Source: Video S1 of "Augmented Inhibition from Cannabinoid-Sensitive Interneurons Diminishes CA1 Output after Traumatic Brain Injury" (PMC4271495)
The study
The authors give mice a lateral fluid percussion injury or sham surgery, cut hippocampal slices 6–8 days later, and use voltage-sensitive dye, field potential and patch clamp recording to compare CA1 network activity.

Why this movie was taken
It is the representative sham slice (C57/BL6 male), stained with di-3-ANEPPDHQ, to be compared with an injured slice. Colour over the grey slice image shows fluorescence change: warm (yellow to red) is depolarization, cool (blue) is hyperpolarization; changes within the noise threshold (2 SD) are uncoloured. CA1 layers from the top: stratum oriens, pyramidale, radiatum, lacunosum-moleculare. Electrodes are visible at the left (stratum radiatum) and right edges; per the Figure 1 legend only the left one is used (100 µA). Each frame is 2 ms; the stimulus comes at 40 ms (frame 20); 178 ms in total. One camera pixel is 25 µm, so the field is about 2 mm wide.

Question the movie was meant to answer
Where, when and with what polarity does membrane voltage change across the CA1 layers after stimulation of stratum radiatum in an uninjured slice?

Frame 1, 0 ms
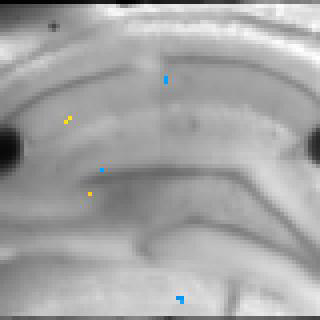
The CA1 network is at rest in this slice, 40 ms before the stimulus. Its pyramidal cells pack their somata into the thin, dark arched band, stratum pyramidale. Their basal dendrites reach outward into stratum oriens, while their apical dendrites run inward through stratum radiatum to tufts in lacunosum-moleculare, with the dentate gyrus beyond. In radiatum, Schaffer collateral axons from CA3 release glutamate onto the apical dendrites. The same axons recruit GABAergic interneurons, and pyramidal cell firing recruits others, so excitation is normally followed within milliseconds by feedforward and feedback inhibition.

The radiatum electrode will fire these axons together, testing how far depolarization spreads and where inhibition curtails it or drives hyperpolarization. Di-3-ANEPPDHQ sits in all membranes, so each 25 µm point sums dendrites, axons, somata and probably glia; it cannot isolate one cell's spikes.

Only about nine isolated spots cross threshold in the whole field now. They have both polarities, follow no layer and occur outside CA1 as well, so they look like noise. They are far rarer than the roughly 5% that independent noise would push past 2 SD, so the display is probably stricter than a plain 2 SD cut, or these frames themselves set the baseline. This shows no synchronized population response, though not silence: scattered spontaneous firing and tonic inhibition would fall below detection. It is the baseline against which the evoked response can be judged.

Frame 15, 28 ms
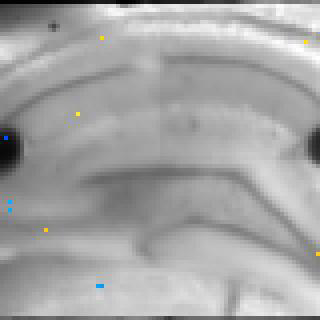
The CA1 network stays at rest, with no detectable population response, and the stimulus is still 12 ms away. The few pixels beyond threshold change place from frame to frame, show both polarities and do not build up in any layer. One now falls on the dark radiatum electrode, which hides the tissue, so it is unlikely to report neuronal membrane. This strengthens the earlier reading of these pixels as noise.

Synchronous synaptic input should look different: pyramidal cell membranes integrate current over roughly ten milliseconds or more, so a shared EPSP or IPSP would probably persist through several 2 ms frames and occupy neighbouring dendrites along a layer. Nothing here does. The intact slice therefore shows no spontaneous population burst over these 28 ms, although asynchronous firing and small synaptic potentials could still go undetected. A coherent, layered signal after the shock could then be attributed to the stimulated axons and the circuit they recruit.

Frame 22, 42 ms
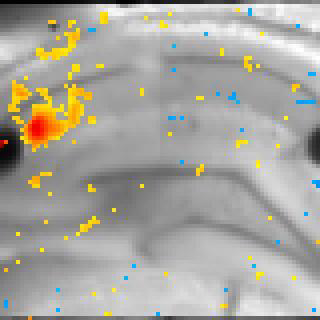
The stimulated Schaffer collaterals and the dendrites around them are now depolarizing as a population. A small patch of stratum radiatum beside the electrode crosses threshold at 40 ms; 2 ms later it is stronger and several hundred micrometres wide, with its peak about 100 µm from the electrode edge. The shock probably excites local axons and dendrites directly, while glutamate acting on AMPA receptors starts to add EPSPs; the dye cannot separate these.

Weaker, patchy depolarization reaches stratum pyramidale and oriens. This could reflect current spreading toward pyramidal cell somata and basal dendrites, or directly stimulated fibres, and does not prove firing. Distal CA1 shows no coherent response, and no layer is hyperpolarized, as expected if feedforward inhibition needs an extra synapse.

One correction: between 34 and 38 ms, still before the shock, scattered spots of both polarities rise from about 20 to 120 across the field, and many then persist across frames. The injured slice shows the same step at the same time, so it probably comes from how the noise baseline was set rather than from the tissue. Persistence alone therefore does not identify synaptic input; clustering, growth and timing do.

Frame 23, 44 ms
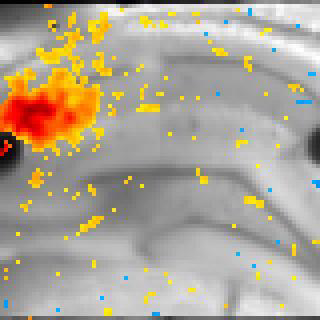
The pyramidal cells near the electrode are now depolarizing across more of their length, probably because glutamatergic EPSPs are building on the initial axonal volley. Over these 2 ms the patch in stratum radiatum strengthens and becomes continuous over roughly 600 µm, with its front advancing about 100–200 µm along CA1. Since a directly evoked spike volley should be brief, growth 4 ms after the shock favours a synaptic contribution, though slower-conducting fibres could add to it.

The peak shifts about 100 µm toward the somata, and nearby stretches of stratum pyramidale that were below threshold are now strongly depolarized. Current spreading from the apical dendrites, or synapses on their proximal parts, could do this; firing is possible but unresolved. Depolarization in stratum oriens is broader but weaker and patchy, while little spreads toward lacunosum-moleculare.

Distal CA1 has only scattered signals, and no layer shows coherent hyperpolarization. Feedforward inhibition may already be starting, masked by stronger excitation.

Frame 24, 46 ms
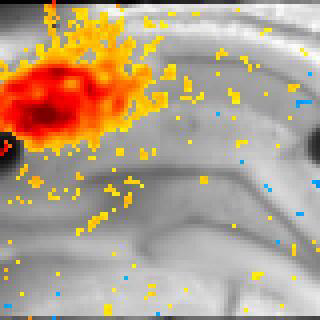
The pyramidal cells are now depolarizing strongly from proximal apical dendrites to cell bodies, and the response is spreading along CA1. The radiatum focus holds its place and strengthens, while a second focus appears near stratum pyramidale. Six milliseconds after the shock, this could be EPSP current reaching the somata or the start of synchronized firing, which the summed dye signal cannot tell apart.

The front advances roughly 300–400 µm in 2 ms, about 0.15–0.2 m/s, near known speeds for unmyelinated Schaffer collaterals. Axons probably carry it, with EPSPs following, though growing signals crossing threshold may inflate the estimate. Continued growth strengthens the synaptic interpretation.

Stratum oriens fills in but stays weaker, consistent with current reaching basal dendrites or with activated oriens fibres. A few hundred micrometres from the electrode, the deep edge also moves about 100 µm toward lacunosum-moleculare, to roughly 400 µm from the cell layer. The signal there is only about a sixth of that in proximal radiatum, so distal dendrites may simply receive current spreading from stronger synapses nearer the soma. Distal CA1 still lacks a coherent response. No layer hyperpolarizes, so any feedforward inhibition remains masked or too weak to detect.

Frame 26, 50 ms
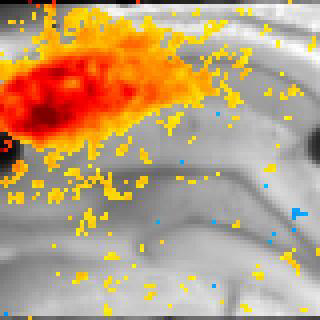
The CA1 response is moving from local build-up to spread. Pyramidal cells near the electrode hold a near-plateau, while those farther along CA1 continue to depolarize. By 10 ms after the shock, continuous depolarization reaches about 1.2–1.3 mm from the electrode. Its tip lies in proximal stratum radiatum, as expected for EPSPs from Schaffer collaterals running parallel to the cell layer.

The front advances roughly 250 µm, then about 175 µm, in successive 2 ms steps. Axonal conduction should not slow this much, so the edge probably also reflects weaker, slower-rising EPSPs crossing threshold as fewer stimulated axons reach distal dendrites. This weakens my earlier speed estimate.

The plateau suggests that synaptic current is balanced by leak and perhaps feedforward GABAergic shunting, which need not hyperpolarize. Stratum oriens fills in farther along. Near the electrode, weak depolarization now extends 400 µm or more below the cell layer, probably into lacunosum-moleculare, with scattered patches toward the dentate gyrus; whether it reflects tuft synapses, passive spread or scattered light is unclear. Distal CA1 remains patchy, and no layer hyperpolarizes coherently.

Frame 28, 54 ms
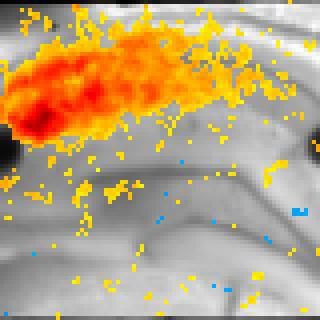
The CA1 response now splits by distance: pyramidal cells near the electrode begin to repolarize while those farther along are still depolarizing. Near the stimulus, the signal weakens from radiatum through stratum pyramidale, mostly between 52 and 54 ms, and the strongest radiatum focus shrinks but holds its place. Earlier patches of depolarization join in distal proximal radiatum and pyramidale, extending a weak, partly broken response to roughly 1.7 mm from the electrode.

This offset fits axonal delay plus slower distal EPSP build-up. Proximal decline probably combines fading AMPA current, leak and potassium currents, and feedforward and feedback GABAergic inhibition. The timing suits inhibition, but only GABA receptor block could separate it from EPSP decay. No CA1 layer hyperpolarizes coherently, so inhibition would be acting as a shunt here.

Signals toward lacunosum-moleculare thin out, suggesting little sustained tuft input. The "plateau" I described at 50 ms was a brief peak, and the slowing of the front did not persist.

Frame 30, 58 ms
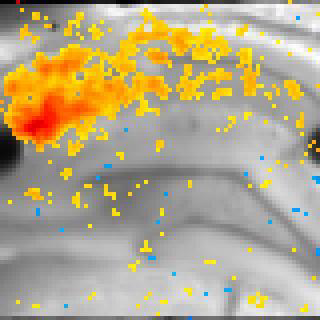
The CA1 response has passed from spreading to repolarization: 14–18 ms after the shock, pyramidal cells lose depolarization along much of CA1 and the front no longer clearly advances. Mid-CA1 radiatum weakens at 56 ms and breaks into patches by 58 ms. The weaker distal patches change less, probably because their input arrived later.

Decay also differs between layers. In mid-CA1, stratum pyramidale falls below threshold from 56 ms, while proximal radiatum and oriens remain depolarized on either side. Basket cell GABA release around the somata could explain this by clamping them near rest while dendritic EPSPs outlast it. However, the signal there was already patchy, and a somatic layer may simply give a smaller dye signal. The radiatum focus by the electrode is shrinking but remains strongest, as expected where the most axons were recruited.

Isolated hyperpolarized pixels follow no CA1 layer, so inhibition, if active, still appears as faster repolarization rather than hyperpolarization.

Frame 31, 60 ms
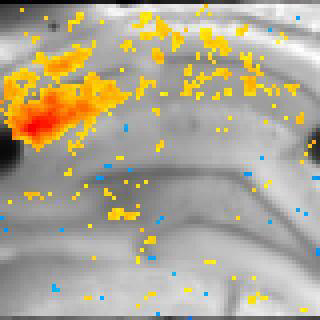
Pyramidal cells near the electrode are now repolarizing along the oriens edge of their cell layer, while their stimulated apical dendrites stay strongly depolarized. Twenty milliseconds after the shock, a gap opens along this edge, splitting the previously joined response into a strong radiatum domain and a weaker, shrinking strip in oriens. The gap centres about 50 µm to the basal-dendrite side of the darkest part of stratum pyramidale. The peak beside the electrode barely weakens, but continuous radiatum depolarization retracts from roughly 1 mm to 700 µm along CA1.

This extends the mid-CA1 pattern into tissue where the somatic response had been continuous, so earlier patchiness alone no longer explains it. GABA released around the somata and first basal branches, perhaps with potassium currents after firing, could hold them near rest while slower synaptic current, possibly including NMDA receptors, sustains the apical dendrites. However, this edge was already weaker than oriens and radiatum on either side near the response peak, at 50–54 ms, so a smaller dye signal falling below threshold could also leave a gap.

Farther along CA1, patches thin out more slowly. The few hyperpolarized spots form no layer, so depolarization is being lost here without detectable population hyperpolarization.

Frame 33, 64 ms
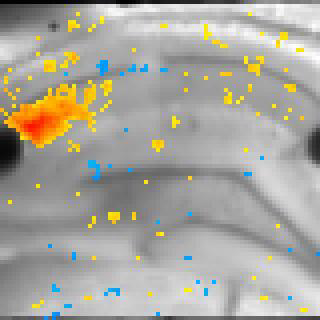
The CA1 network may now be shifting from depolarization to inhibition around the pyramidal cell bodies. After a single hyperpolarized pixel at 62 ms, a broken row of them lies along stratum pyramidale and its oriens border at 64 ms, spanning roughly 400 µm just beyond the depolarized radiatum patch. This is the first hyperpolarization to follow a CA1 layer. A smaller somatic dye signal alone could not reverse polarity, so it favours active inhibition over my threshold explanation there. Basket cell GABA-A currents fit the place and the 24 ms delay, perhaps showing where excitation is weaker, but potassium currents after firing could contribute. One sparse frame makes this tentative.

Near the electrode, oriens breaks into fragments and radiatum retracts to about 500–550 µm, while its peak weakens only slightly. Synaptic depolarization thus lasts longest where most axons were probably recruited. Distal patches thin further. A hyperpolarized cluster beside the dentate also grows, but its origin is unclear.

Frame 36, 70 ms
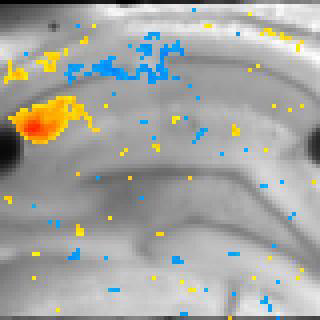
Pyramidal cells in proximal and mid-CA1 are now hyperpolarizing as a population around their somata and neighbouring dendrites. By 70 ms, the broken row along stratum pyramidale has joined into a nearly continuous band about 750 µm long. It extends toward the electrode, then through mid-CA1, where it broadens into oriens and about 100 µm into proximal radiatum at 68–70 ms. This growth over four frames settles most of my doubt at 64 ms that the row was real. GABA-A currents from basket and bistratified cells probably drive it, emerging as excitation fades. In single mouse CA1 cells, Schaffer collateral stimulation mainly hyperpolarizes basal dendrites, and GABA-A block removes the hyperpolarization (PMC3823620). Potassium currents after firing remain possible.

Apical dendrites near the electrode stay depolarized, but their domain pulls back from the cell layer, so single cells there may hold opposite polarities along their length. Slow EPSPs could sustain this, as could glial depolarization by released potassium. A weak strip in outer oriens, near the alveus, also persists. Distal pyramidale and radiatum depolarization largely disappears without a matching hyperpolarized band.

The cluster beside the dentate has faded and was probably noise.

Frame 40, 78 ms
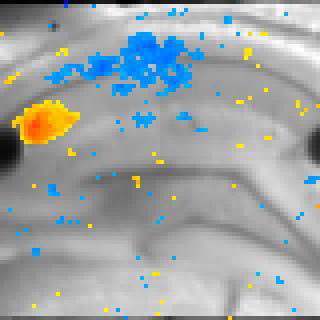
Inhibition now dominates the voltage of mid-CA1 pyramidal cells, while excitation survives only near the stimulus. Between 70 and 78 ms the hyperpolarized domain deepens, fills its gaps and lengthens to about 1 mm. In mid-CA1 it covers oriens, pyramidale and proximal radiatum about equally densely. Separate small patches grow about 250–350 µm below the cell layer, near the border with lacunosum-moleculare. They are detached from the main domain, so they could mark GABA release onto distal dendrites rather than current spreading from the somata, but they are sparse.

The domain is still growing 38 ms after the shock. Schaffer collateral-evoked GABA-A currents in rat CA1 peak about 32 ms after the stimulus at room temperature (PMC2814005), so GABA-A current, unmasked further as EPSPs fade, could account for this growth. GABA-B or after-spike potassium currents may add but are not required.

The apical dendrites near the electrode keep losing depolarization slowly: their patch shrinks from about 550 to 430 µm and its peak weakens slightly. The outer oriens strip fragments, and distal CA1 shows no layered response. One refinement: near the electrode the hyperpolarization lies mainly on the oriens side of the cell layer, implicating basal dendrites more than somata there.

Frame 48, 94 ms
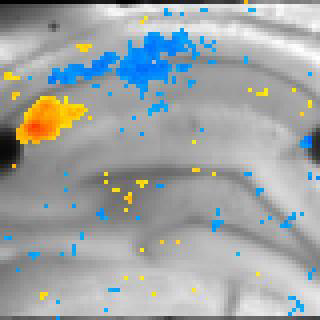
Mid-CA1 pyramidal cells are holding the height of their hyperpolarization, now with a small dip. The domain across oriens, pyramidale and proximal radiatum is largest at about 80–86 ms, then loses about a fifth of its area by 94 ms, mostly at its distal, radiatum-side edge. It still runs about 900 µm, and its arm toward the electrode stays on the oriens side of the cell layer.

A plateau this long, up to 54 ms after the shock, fits slowly decaying GABA-A currents, perhaps from asynchronous or repeated interneuron firing, with GABA-B or after-spike potassium currents possibly adding. A loss this small, so close to threshold, does not yet show that inhibition is ending. The small patches near the lacunosum-moleculare border persist but do not grow, so distal dendritic hyperpolarization remains minor.

Near the electrode, the depolarized patch has stopped shrinking, at roughly 425–475 µm, and its strength stays flat from 78 ms. AMPA EPSPs should largely be over, so NMDA current or depolarized glia become likelier, though the dye cannot distinguish them.

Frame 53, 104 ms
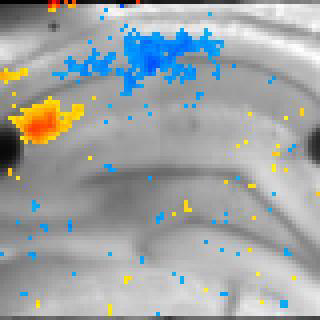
Pyramidal cells in mid-CA1 remain hyperpolarized 64 ms after the shock. The core holds its depth at the oriens–pyramidale border and its distal edge fills in again, while the arm toward the electrode, mainly basal dendrites in oriens, thins by about a quarter. The small patches near the lacunosum-moleculare border are gone by 98 ms, leaving hyperpolarization around the somata, basal dendrites and the first part of the apical dendrites. GABA-A currents alone could last this long: when Schaffer collaterals recruit them in rat CA1 at room temperature they decay over roughly 280 ms (PMC2814005). GABA-B or after-spike potassium currents remain possible but are not needed to explain the duration.

Beside the electrode, depolarization is no longer merely lingering. The patch keeps its extent, about 450–500 µm, but its stronger part gains about 15% between 94 and 104 ms and broadens along radiatum. A fading NMDA current alone should shrink, so glia look somewhat likelier. In rat hippocampal slices, astroglial glutamate uptake and potassium clearance both contribute to dye signals after Schaffer collateral stimulation (PMC4455916). Continuing glutamate input, weakening inhibition or lasting local effects of the stimulus cannot be excluded.

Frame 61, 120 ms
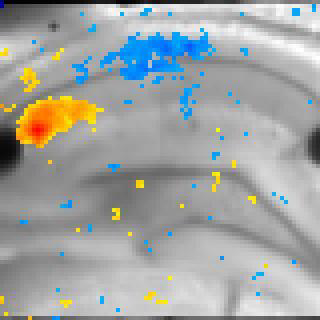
The radiatum beside the electrode keeps re-depolarizing 70–80 ms after the shock, while mid-CA1 pyramidal cells stay hyperpolarized. The depolarized patch grows from about 475 to 550 µm, filling in along the axon path, and its peak strengthens by about a fifth on the display scale, about 100 µm from the electrode and close to the original focus.

A single volley's AMPA current should not regrow so late, and passively decaying NMDA current fits poorly too. Glia depolarized by potassium released from the stimulated axons and dendrites becomes the better explanation, since such signals are known to build slowly where activity was strongest. Waning inhibition that unmasks residual EPSPs, or slow baseline drift in the dye signal, could also contribute.

The perisomatic and basal hyperpolarization persists but is now weakening: from about 110 ms its radiatum side retreats, its deepest zone pales by 118–120 ms and its arm toward the electrode loses more than half its area, while its distal edge only fluctuates. This suggests slowly fading GABA or potassium currents. A small hyperpolarized string crossing mid-CA1 radiatum at 118–120 ms is too sparse to interpret.

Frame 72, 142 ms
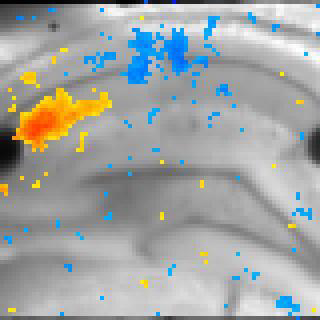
Mid-CA1 inhibition is now waning, while stimulated radiatum stays depolarized 102 ms after the shock. Pyramidal cells lose hyperpolarization first in the arm toward the electrode, which is mostly fragments by 134 ms. The core around their somata and basal dendrites lasts longer: it thins unevenly and refills at 138 ms before nearly splitting into two clusters at 140–142 ms. The split may be noise at threshold, but the overall shrinkage fits decaying GABA or potassium currents. The mid-CA1 radiatum string scatters by 128 ms, supporting my reluctance to interpret it.

Beside the electrode, the depolarization weakens at its peak by about a fifth between 124 and 130 ms, then its strong zone recovers by 138–142 ms while the patch lengthens to roughly 600–625 µm along radiatum. Extracellular potassium would diffuse only about 10–20 µm in this time, so the lengthening more likely reflects locally depolarized glia, electrical coupling between them, or residual EPSPs less opposed by inhibition. The dip shows that the build-up is not steady, but a partial recovery keeps glia plausible; dye drift also remains possible.

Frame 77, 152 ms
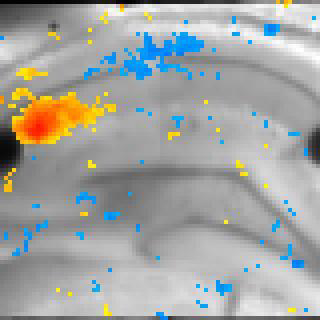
Mid-CA1 pyramidal cells keep losing hyperpolarization 112 ms after the shock, while radiatum beside the electrode depolarizes further. The hyperpolarized clusters rejoin from 144 ms, so their split at 142 ms was fluctuation around threshold. The domain then thins and pales into a strip mainly in oriens and along its pyramidale border. Its arm toward the electrode refills at 146–150 ms, then partly breaks up, so loss there is uneven. This still fits slowly decaying GABA or potassium currents, now near detection threshold.

In radiatum, the peak strengthens through 152 ms close to the original focus, while the far tip fragments and the small patches on its lacunosum-moleculare side disappear. The strengthening is therefore local, not a new wave along the axons. The strongest zone is now about 40% above its low point at 78–94 ms and higher than at any time since about 62 ms. A climb over some 60 ms with one dip fits slow glial depolarization, by potassium or glutamate uptake, better than a decaying synaptic current, although renewed synaptic input, drift or slight electrode movement could also produce it.

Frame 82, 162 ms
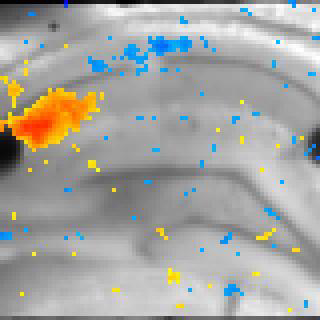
Mid-CA1 pyramidal cells are losing hyperpolarization mainly around their cell bodies, while a remnant persists among basal dendrites in oriens, now 122 ms after the shock. The domain still spans roughly 600–650 µm but narrows and starts to separate into pieces. Its strand along stratum pyramidale breaks into isolated spots by 160–162 ms, whereas a small oriens core holds its depth or deepens slightly. Perisomatic GABA-A current may be ending before dendritic GABA or potassium currents, although a weaker somatic dye signal would also drop below threshold first.

Radiatum beside the electrode stays strongly depolarized without forming a new wave. Its peak stops strengthening after about 156 ms and eases by less than a tenth, while the strong zone broadens toward the electrode and the far tip retracts roughly 100 µm. The rise I noted at 152 ms has therefore levelled off rather than reversed. Depolarized glia could sustain such a plateau, as could residual synaptic current or dye drift; the strip at the electrode edge could reflect slight movement.

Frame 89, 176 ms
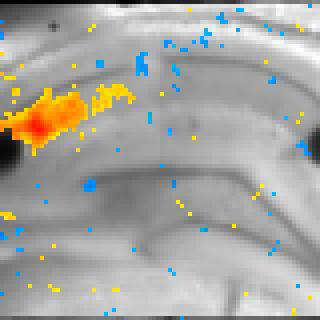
Mid-CA1 pyramidal cells have nearly returned to baseline 136 ms after the shock, as the last coherent hyperpolarization breaks up. The oriens core holds together only until about 164 ms, then splits into pieces by 166–168 ms; by 176 ms only scattered clusters remain, the largest reaching from oriens across the pyramidale border. That remnant, and the rapid loss of the core, weaken my suggestion at 162 ms that perisomatic inhibition ended clearly before basal dendritic inhibition. Slowly decaying GABA or potassium currents still fit, and sub-threshold inhibition may continue.

Beside the electrode, stimulated radiatum stays depolarized. Its main patch shortens slightly, to about 550 µm, while its peak tightens at the original focus. Beyond it, a weak patch in proximal radiatum separates by 170 ms and grows to about 270 µm. Growth this slow rules against a new axonal volley. Waning inhibition may be unmasking residual EPSPs there, although glial depolarization or dye drift near threshold could look the same.

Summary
Schaffer collateral axons excite CA1 pyramidal cell dendrites and recruit GABAergic interneurons, so inhibition follows excitation. CA1 showed no coherent response before the shock at 40 ms. Depolarization then began in radiatum beside the electrode and invaded stratum pyramidale and oriens by 44–46 ms. It was continuous to about 1.2–1.3 mm along CA1 at 50 ms, with weak patches to about 1.7 mm at 54 ms. Axonal conduction followed by EPSPs probably produced this spread.

Repolarization began near the electrode by 54 ms and opened a gap along the cell layer and its oriens edge at 56–60 ms. From 64 ms, mid-CA1 pyramidal cells hyperpolarized around their somata, basal dendrites and proximal apical dendrites. This domain was largest at about 80–86 ms, held to about 108 ms, then waned to fragments by 176 ms. GABA-A currents probably started it and could have sustained it: when Schaffer collaterals recruit them in rat CA1 at room temperature, they peak near 32 ms and decay over roughly 280 ms (PMC2814005). GABA-B or after-spike potassium currents may have added. Radiatum beside the electrode never returned to baseline and slowly depolarized again after about 94 ms, so depolarization and hyperpolarization were separated in space as well as time.

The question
In this uninjured slice, depolarization starts in stimulated radiatum (40–42 ms), spreads through pyramidale and oriens and along CA1, and is greatest around 50 ms. Near the electrode it reaches weakly to about 400 µm below the cell layer at 46–52 ms, probably into lacunosum-moleculare. Hyperpolarization follows from 64 ms, mainly in mid-CA1 oriens, pyramidale and proximal radiatum, while radiatum near the electrode stays depolarized to the end.

The movie answers where, when and with what polarity clearly for proximal and mid-CA1 (42–54, 64–78 and 120 ms), but only partly for distal CA1 and lacunosum-moleculare, where signals are weak or patchy. It cannot identify the currents or show whether the cells fire. One slice also cannot show what injury changes.

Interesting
1. Hyperpolarization is strongest in mid-CA1 oriens and pyramidale, away from the stimulus. Basket and bistratified cells may be revealed where excitation is weaker, or oriens interneurons may be driven by pyramidal cell firing. In single mouse CA1 cells, Schaffer collateral stimulation mainly hyperpolarizes basal dendrites through GABA-A receptors (PMC3823620). I am confident of the location, not the cause. Gabazine, a GABA-B antagonist and patch recordings from mid-CA1 pyramidal cells would separate GABA from potassium currents.

2. Radiatum within about 0.6 mm of the electrode stays depolarized for at least 136 ms. Its strength bottoms at 78–94 ms, then climbs about 40% by 152 ms, with a dip near 130–134 ms. A decaying NMDA current would not climb; glia depolarized by potassium or glutamate uptake could, and both contribute to such dye signals in rat slices (PMC4455916). Residual EPSPs, drift and movement remain open: in the injured slice, a spurious-looking hyperpolarization grows beside the right, apparently unstimulated, electrode. The persistence is clear; its source is not. AMPA/NMDA block, EAAT2 block, barium to block glial Kir4.1 channels, TTX and unstimulated sweeps would test these.

3. Stratum pyramidale and its oriens edge fall below threshold before radiatum and outer oriens (56–60 ms), and the same band hyperpolarizes from 64 ms. Perisomatic inhibition may end somatic depolarization first; moderate confidence, because near the electrode this band was already weaker than its neighbours at 50–54 ms, as a smaller somatic dye signal would predict. Silencing parvalbumin interneurons, with dye signals normalized by layer, should remove the gap if inhibition causes it.

